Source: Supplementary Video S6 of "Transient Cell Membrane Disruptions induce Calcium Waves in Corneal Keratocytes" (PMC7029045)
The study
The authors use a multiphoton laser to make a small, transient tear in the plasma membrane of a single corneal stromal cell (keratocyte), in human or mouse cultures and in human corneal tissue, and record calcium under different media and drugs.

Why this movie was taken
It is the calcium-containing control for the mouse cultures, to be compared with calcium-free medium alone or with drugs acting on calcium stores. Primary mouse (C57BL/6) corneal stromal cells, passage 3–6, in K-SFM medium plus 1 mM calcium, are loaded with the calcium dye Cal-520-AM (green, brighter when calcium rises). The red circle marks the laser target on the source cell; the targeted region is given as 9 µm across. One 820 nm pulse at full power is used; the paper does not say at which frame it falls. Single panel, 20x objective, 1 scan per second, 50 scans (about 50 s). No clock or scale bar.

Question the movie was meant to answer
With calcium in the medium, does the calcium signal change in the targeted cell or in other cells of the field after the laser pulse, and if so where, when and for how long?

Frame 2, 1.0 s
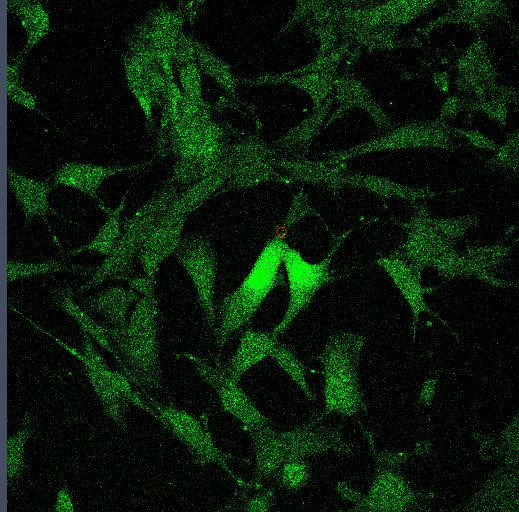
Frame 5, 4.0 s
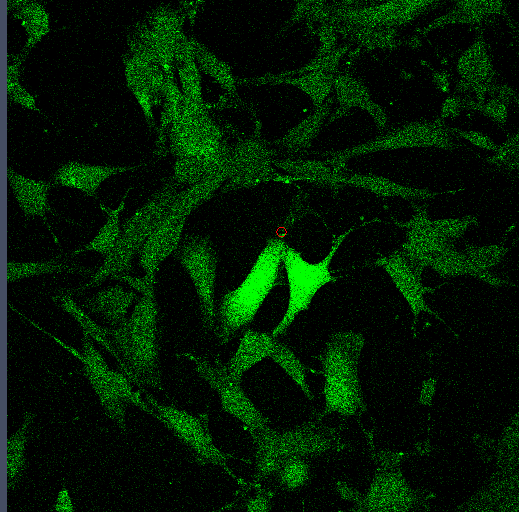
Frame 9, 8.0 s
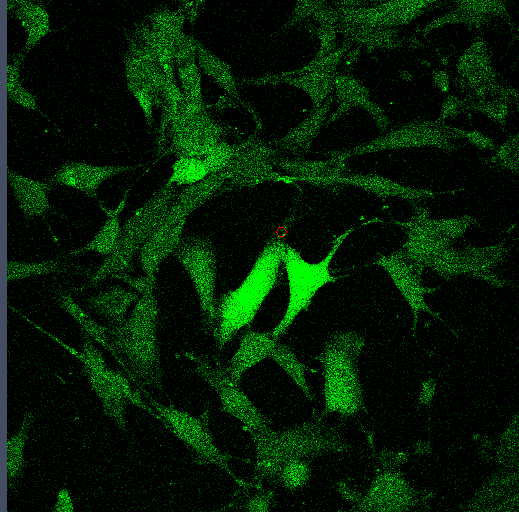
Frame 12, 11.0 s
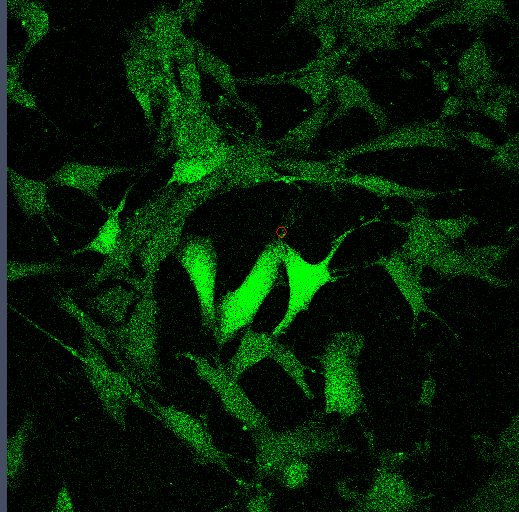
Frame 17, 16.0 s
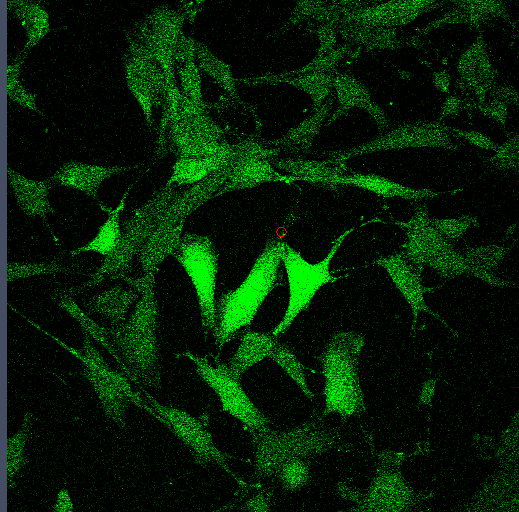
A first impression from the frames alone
Ordered hand-off where three cell ends converge, entering the adjacent cell at the part farther from the wound. Seen: the wave reaches the targeted cell's far end at about 6 s, the adjacent spindle cell starts at its tail at about 8–9 s, and the late spindle cell starts at its near tip at about 10 s. By eye, the adjacent cell's upper body lies closer to the laser target than its tail, yet the tail leads by about one scan. Inference: ATP spreading only from the wound should reach the upper body first, so this favours a gap-junction hand-off or local release of ATP at the targeted cell's far end. Uneven receptors or stores along the cell could also place the start at the tail, and a one-scan lead is thin evidence.

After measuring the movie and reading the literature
One neighbour cell lights up far-half first
After one cultured mouse corneal cell is wounded by a laser, one of seven measured neighbours brightens about one second earlier in its half farther from the wound, beside the wounded cell's far end, but the film cannot show how the signal got there and most neighbours do not behave this way.

The claim kept is small: 1 of 7 measurable neighbours in this movie brightens first in the half farther from the wound. Five of the seven are entered on the wound side and one is unclear; in four other mouse movies 1 of 12 neighbours shows far-side entry. The tests that would settle the route, gap-junction block and apyrase on such a cell trio with faster scans, cannot be done on these files.

What is seen. The targeted cell carries calcium down its body at about 9 µm/s, reaching its far tip at 6.3 s. The left neighbour's lower half, beside that end, reaches half-height at about 10 s and its upper end, nearer the laser spot, at about 11 s. After removing glare the lead is 0.93 s [0.61, 1.21] for the tail and 0.99 s [0.79, 1.22] for the middle. Tail and middle do not differ, so the first reader's tail start at 8-9 s is not upheld. Split by wound distance the raw lead is only 0.38 s. The late spindle cell starts at its near tip at 10.1 s and conducts to 17.6 s.

What is untested is the cause. Even ATP spread from the wound, sensed uniformly, predicts the upper end first and is unlikely. That does not establish a hand-off. The late cell's first-lit end is also about its wound-nearest end, and it fires with the left cell. Cells on the opposite side fire in the same period. The cell abutting the targeted far end stays nearly silent, at most 10-16 %. The late cell is lit first at its left tip, not where fine processes approach it. A weak early foot in the left cell is not far-half first. Unequal delays and excitability fit most of this, but were not measured. A relay remains possible for the left cell: the gap is about 8 µm, Cx43 occurs in such cultures, and the paper finds mouse responses insensitive to apyrase.

The source paper plots staggered whole-cell rises in human cells (Fig. 1b) and cell numbers and areas for this experiment (Fig. 3), not direction within a neighbour. The nearest opened work is the astrocyte study PMC5640625, with gap-junction spread near the stimulus and ATP beyond. What is left as new is a one-second within-cell order in one cell, with one similar cell in another movie. Interest is low to moderate.

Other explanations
1) Local relay at the far end, by gap junction or local ATP (first reader), about 25 %, for the left cell only. For: lower half first; left tail within about 8 µm of the targeted cell; fine processes appear to join the targeted tip to the late cell; Cx43 at junctions of mouse cells in other dishes; paper's mouse response insensitive to apyrase. Against: lag of about 4 s; the abutting cell is silent; the late cell is first lit at its left tip (10.1 s), with the region near the fine processes at 11.1-11.5 s; 18α-GA does not lower responding mouse cells (6.63 v 5.65), though it lowers area to 39 %. Tests needed and not possible on these files: gap-junction block, Cx43 loss and apyrase on this geometry, and faster scans. Gap junction and local ATP cannot be separated.
2) Wound-borne ATP with a more excitable lower half, about 15 %, overlapping with the best explanation. For: narrow ends lead in the late and far-left cells; foot not far-half first. Against: no measure of receptors or stores.
3) Even ATP spread from the wound sensed uniformly, under 5 %: r²/4D with an assumed D of 300 µm²/s gives the upper end 3.9 s and the tail 6.6 s, opposite to what is seen. This is a scale estimate, not a fit.
4) Artefact, about 5 %: glare, raster delay and clipping explain the early tail start but not the corrected 0.9-1.0 s. The glare correction assumes a constant leak fraction.

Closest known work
Nearest opened: PMC5640625 (passages), astrocytes: proximal wave by gap junctions, distal wave by ATP released within the proximal region, not likely from the stimulated cell alone. Same: relay away from the stimulus. Differs: cell type and stimulus; no entry point within a neighbour in the passages read.
PMC3531288 (passages): endothelial chains, about 17 µm/s, cell-to-cell time varying about twofold. Same: variable delays, role of layout. Differs: patterned endothelium.
PMC13738708 (opened, only an abstract-length text available; preprint): single-cell laser injury in endothelium, first ring of neighbours blocked by carbenoxolone, farther spread needs ATP. Same: stimulus and mixed route. Differs: endothelium.
PMC11023258 (passages): same wound in corneal epithelium, propagation not influenced by gap junctions or ATP.
PMC7029045 (source, opened).
Left as new: only the within-neighbour direction in one stromal cell, plus one far-side-first cell in S21.

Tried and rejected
Drift and repeats: none. Raster delay: corrected throughout. Clipping: order persists in less clipped blocks. Glare: real, removes tail-before-middle, leaves lower-before-upper. Serial pass from left cell to late cell: rejected, they start within about 0.5 s. Late cell as support for a far-end source: non-discriminating. Rule across neighbours: rejected, 1 of 7 here and 1 of 12 elsewhere. Candidates that did not pass: a second S21 cell (-0.53 s [-1.31, 0.09]) and an S7 cell (-0.21 s [-0.72, 0.20]). No far-side entry under 18α-GA (0 of 3) or apyrase (0 of 2) is too few to mean block, given how rare it is in controls. Title and abstract searches found no direct match for entry point in a neighbour.

